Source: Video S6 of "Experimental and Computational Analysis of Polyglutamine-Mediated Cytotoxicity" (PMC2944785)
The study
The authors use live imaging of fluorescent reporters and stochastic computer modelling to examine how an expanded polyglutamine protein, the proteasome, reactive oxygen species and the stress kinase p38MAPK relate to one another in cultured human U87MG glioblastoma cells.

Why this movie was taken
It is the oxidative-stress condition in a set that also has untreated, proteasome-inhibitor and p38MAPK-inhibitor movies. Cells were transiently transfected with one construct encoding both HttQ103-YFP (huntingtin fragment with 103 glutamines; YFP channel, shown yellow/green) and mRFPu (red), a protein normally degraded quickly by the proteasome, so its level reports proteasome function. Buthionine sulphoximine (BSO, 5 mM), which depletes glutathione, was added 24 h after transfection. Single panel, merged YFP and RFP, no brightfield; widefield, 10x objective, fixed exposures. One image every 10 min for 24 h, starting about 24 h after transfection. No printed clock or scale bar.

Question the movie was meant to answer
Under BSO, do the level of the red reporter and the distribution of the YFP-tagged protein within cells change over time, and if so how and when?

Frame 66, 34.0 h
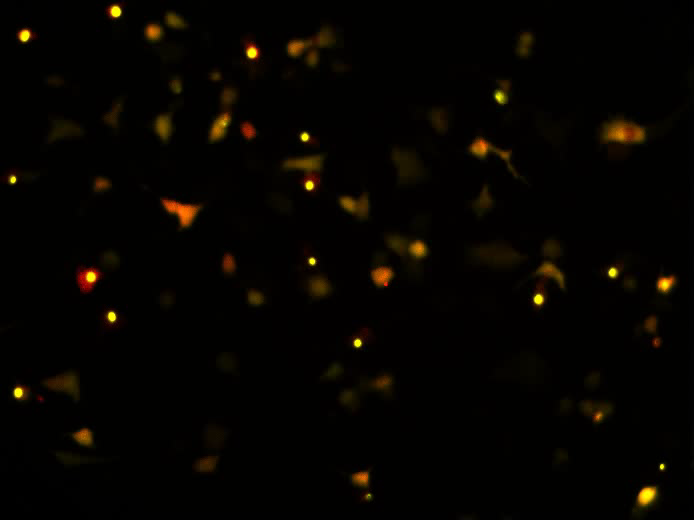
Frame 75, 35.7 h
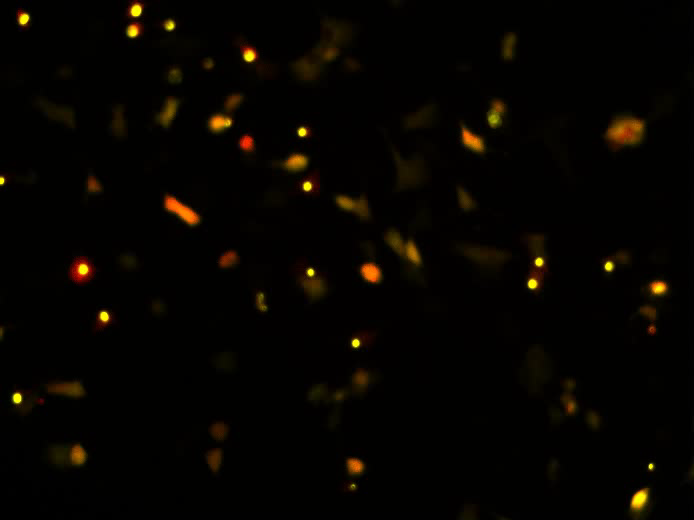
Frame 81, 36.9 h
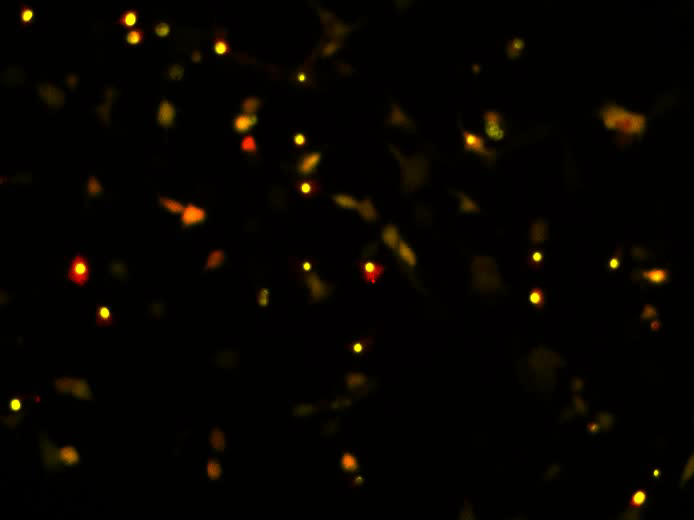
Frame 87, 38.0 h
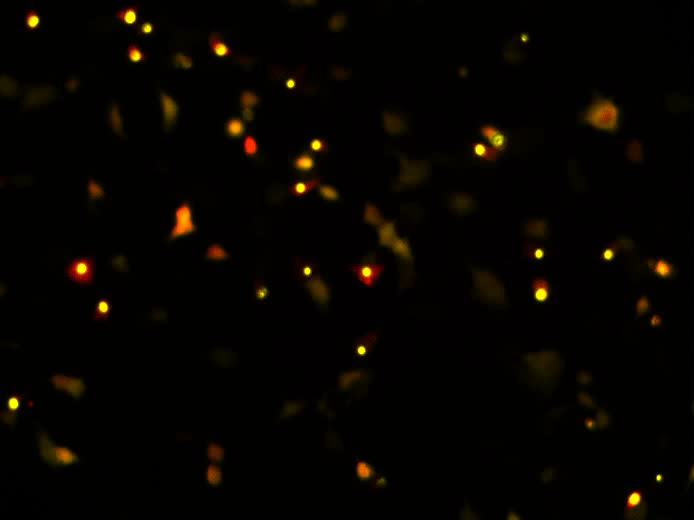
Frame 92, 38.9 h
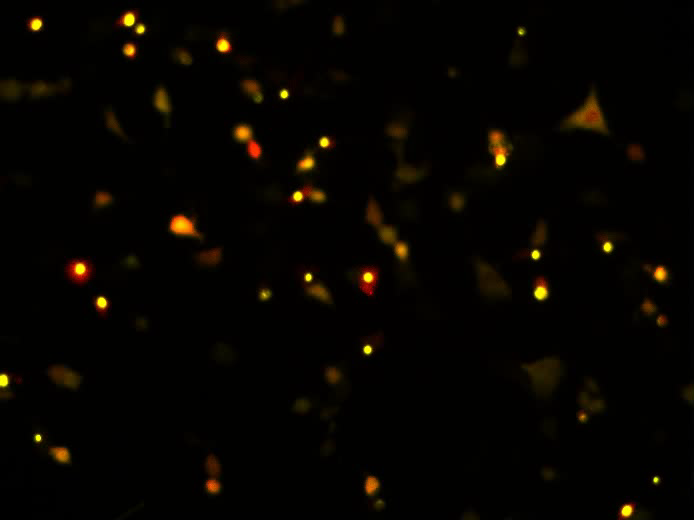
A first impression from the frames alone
A cell in hours-long contact with a grainy HttQ103-YFP remnant later forms its own inclusion at that end. Frames: from about 33.4 h a small granular, partly hollow YFP body sits against a bright compact cell. Around 36.9-37.6 h it ends up beside a dim mRFPu-rich neighbour and appears to follow that cell to about 41.8 h. By 42.1-42.5 h the neighbour has an inclusion at the YFP-rich end where the body lies, with mRFPu at the other side. Note 13 mentioned only an overlapping faint body, not its long history. Knowledge: other studies report that cells can take up polyglutamine aggregates, which can then seed soluble protein. Inference: this may be transfer or engulfment of aggregate-bearing debris followed by seeding. Simple overlap, or conversion by chance during contact, is at least as likely. One counterexample: a second grainy body touches a diffuse cell below the centre from about 41.8 to 48.0 h without a clear conversion.

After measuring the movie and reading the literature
Cell beside protein debris later forms its inclusion
One cell that stayed against a grainy scrap of huntingtin-bearing material for about five hours formed its own clump next to it, but the scrap stayed separate and only this one of four such cells clumped, about what chance would give, so no transfer is shown.

Two tests that a transfer claim needs are missing. Donor and recipient carry the same YFP, so entry of material cannot be shown. Contact could be compared with no contact only in four hand-picked cells, of which one converted, about what chance predicts.

The sequence itself is real. A small, grainy, partly hollow YFP body sits against a bright compact cell from about frames 61-63. It lies between that cell and a dimmer orange one around frames 77-83, then moves off with the orange cell. Tracking keeps it about 10-15 px from the orange cell's centre from frame 82 to 108, roughly five hours. There are no repeated frames or jumps. At frames 109-110 a bright focus appears in the orange cell at the end where the body lies, leaving mRFPu at the other pole.

The remnant is not visibly absorbed. At frame 110 focus and body are two peaks about 10 px and 60 degrees apart, and a separate hollow body is still seen at the end. The cell's mRFPu had roughly doubled between frames 78 and 108, with YFP up 1.5-fold. mRFPu rising before an inclusion is what the authors report in single cells (Fig. 2B).

Inclusions are common: detected ones rise from 5 to 45 with about 40 diffuse cells in view, so a cell has about a one-in-five chance of converting in a contact this long. Three other contacted cells stayed diffuse to the end: the bright cell touched by this same body, one attached to an upper-right body and one below centre. One in four matches about 0.9 expected, but so few cells cannot exclude a several-fold effect. Another inclusion near the upper-right body formed on the far side before touching.

Evidence against my reading: the focus is on the remnant's side of the cell; the pair's summed YFP rose by about a quarter; and an automated test found new inclusions closer to old ones than controls in three of four movies. That test is biased and missed this event, so I do not rely on it.

The bodies appear to arise from expressing cells: one from an inclusion doublet that turned granular, another from a diffuse cell. That they are dead-cell debris is inference. Seeding by acquired huntingtin aggregates is established elsewhere (review). What remains is one well-seen, ordinary event whose cause is untested.

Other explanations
1. Uptake of remnant material that seeds A2's own HttQ103-YFP, about 8%. For: hours of contact, same end, seeding by acquired aggregates established in other systems; proximity skew in a check if taken at face value. Against: body persists, focus offset and separate, 1 of 4 contacts converts. Untestable here: a sub-resolution seed would be invisible and both carry the same YFP.
2. Non-specific effect of neighbouring debris, dying cells or local crowding, about 11%. For: mRFPu rises during contact; a check skew. Against: three contacted cells did not convert; rising mRFPu is general under BSO (Fig. 3B).
3. The focus is a brightened piece of the remnant lying over A2, about 5%. For: remnants vary in brightness; summed YFP of the pair rises by about a quarter. Against: two simultaneous peaks at frame 110; A2's diffuse YFP leaves its mRFPu pole as the focus grows.
4. Different bodies or spliced frames, about 1%: excluded by the frame-by-frame sequence and continuity check.

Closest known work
PMC2944785 (source, opened): same cells; inclusion preceded by mRFPu rise; contact with remnants not discussed in passages read.
PMC7297539 (opened, passages; nearest for the transfer idea): in Drosophila, mutant Htt aggregates taken up by phagocytic glia enter the cytoplasm and nucleate normally soluble Htt. Same: debris-to-neighbour seeding. Differs: distinct tags, a recipient protein that aggregates only when seeded, genetic block of phagocytosis.
PMC5712341 (review, opened, passages): uptake of polyglutamine fibrils by mammalian cells (Yang 2002, Ren 2009), 103Q transmission in H4/HEK co-culture (Herrera 2011), nanotube transfer (Costanzo 2013); originals not opened.
PMC9448931 (review; search abstract only).
Left as new: only an anecdote, one cell with a remnant beside it before its inclusion formed.

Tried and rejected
1. First took the upper-right grainy body (x 475-520, y 80-180) for the event. It is a different body, traced to an inclusion doublet that merged and turned granular; the nearby inclusion formed without contact. Kept as a comparison.
2. Clustering of new inclusions around older ones (a check crashed): 27% v 1% within 20 px here, 41% v 2% in S2, 30% v 3% in S4, 0% v 0% in S8. It runs against independence but is biased (controls exclude regions containing an inclusion, spot splitting adds false near events) and failed its positive control by missing this event. Not used.
3. Hand-interpolated trace, partly misplaced; replaced by tracking.
4. Conversion-by-contact uses hand-picked contacts, found after seeing the result, and automatic counts from a similar detector that may miss or split inclusions; an order-of-magnitude check only.

